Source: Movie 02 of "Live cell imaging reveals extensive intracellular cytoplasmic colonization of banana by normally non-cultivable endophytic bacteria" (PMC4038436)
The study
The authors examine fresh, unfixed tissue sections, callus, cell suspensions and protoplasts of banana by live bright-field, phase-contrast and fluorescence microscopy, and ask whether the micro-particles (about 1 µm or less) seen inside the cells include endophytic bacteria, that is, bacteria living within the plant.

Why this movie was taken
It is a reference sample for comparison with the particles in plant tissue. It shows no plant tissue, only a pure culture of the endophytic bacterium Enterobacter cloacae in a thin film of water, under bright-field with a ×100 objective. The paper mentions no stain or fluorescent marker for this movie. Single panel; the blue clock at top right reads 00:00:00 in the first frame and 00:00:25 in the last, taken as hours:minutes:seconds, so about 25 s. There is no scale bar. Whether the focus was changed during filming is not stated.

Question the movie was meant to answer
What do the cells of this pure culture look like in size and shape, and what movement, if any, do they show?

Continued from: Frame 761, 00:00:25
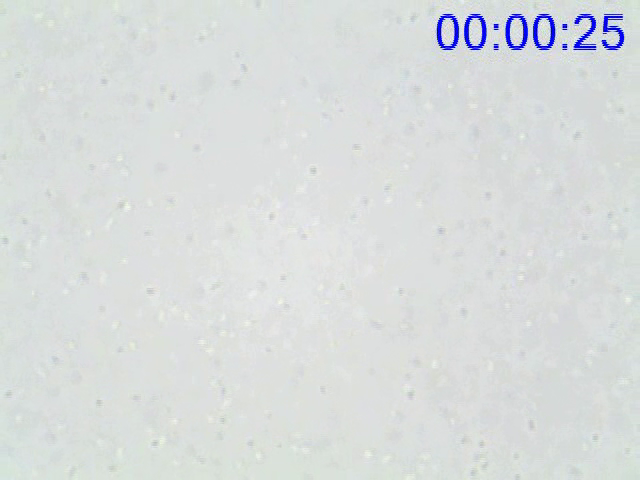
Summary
*Enterobacter cloacae* cells are small, usually flagellated rods, known from other work to swim when their motors are powered. Here they behaved as passive particles. A slow current carried them all the same way at about 2.5 dot widths per second, nearly steadily for 25 s, with only small fluctuations such as a brief slowing near 23.4 s. On top of this each cell strayed about one dot width per second in any direction, and the mean square of that wandering grew roughly in proportion to time over the first second, as Brownian diffusion requires. Rods pointed every way relative to their travel and wandered as much across their axis as along it; one turned through more than 70° between 0 and 8 s without heading off along its new axis, and others moved broadside at about 12 s and 17–19 s. A few cells hardly advanced for one to three seconds while the rest drifted past, so stage movement cannot be the whole cause; those cells probably lay in slow water near the glass or were held there. Cells were mostly single, but a trio of dark cells stayed together from about 14 s to the end. No followed cell made a clear run, and no growth or division was visible.

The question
The movie answers largely. The cells appear as dots and short rods, mostly single with some close pairs and at least one lasting cluster; the frames at 0, 7, 19 and 25 s show this range. Most outlines are only slightly longer than wide, and the longest clear rods are about 2–2.5 times a dot width. At 7–8 s one dot turned into a slanted rod as it drifted, so at least some dots are rods seen end-on; others are probably blurred by focus and the coarse image. Without a scale bar, size cannot be measured; about 1 µm wide or less and 1–3 µm long comes from other work. Movement is clear: a steady shared drift plus individual wandering and turning that fit Brownian motion. Directed swimming was not seen. A search for steady runs of roughly 13 to 34 dot widths per second found none, but it would catch only about a third to a half of them, so weak, brief or fast swimming cannot be excluded in every cell.

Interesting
1. No followed cell ran, though the species is often motile. In other work, an *Enterobacter* strain swam during exponential growth but was nonmotile after overnight growth [PMC9241836], and in wild *E. cloacae* complex isolates fewer than 10% to a little over 40% of cells swam [PMC6448878]. Culture age, washing or low oxygen could each explain this culture. I am fairly sure for followed cells, less sure for the population. Test: film fresh and old cultures in a sealed, flow-free chamber at a high frame rate, with killed cells as a control, and stain flagella.

2. Three dark cells kept a triangle about two dot widths on a side for some 11 s, while free cells wandering at the measured rate would have separated by several dot widths. They drifted and flexed as a unit, and from about 18 s a fourth cell kept close to them for several seconds. Weak stickiness from surface polymers, or incomplete separation after division, could join them. Confidence that the trio is attached is high; the link itself is unknown. Test: film pairs and clusters without flow, with and without polymer-degrading enzymes.

3. Bright and dark cells coexist throughout. Depth and tilt probably explain this, as contrast reverses across focus, but differences in cell contents or viability are possible. Confidence in a biological difference is low. Test: focus through individual cells, then apply a membrane-integrity stain.

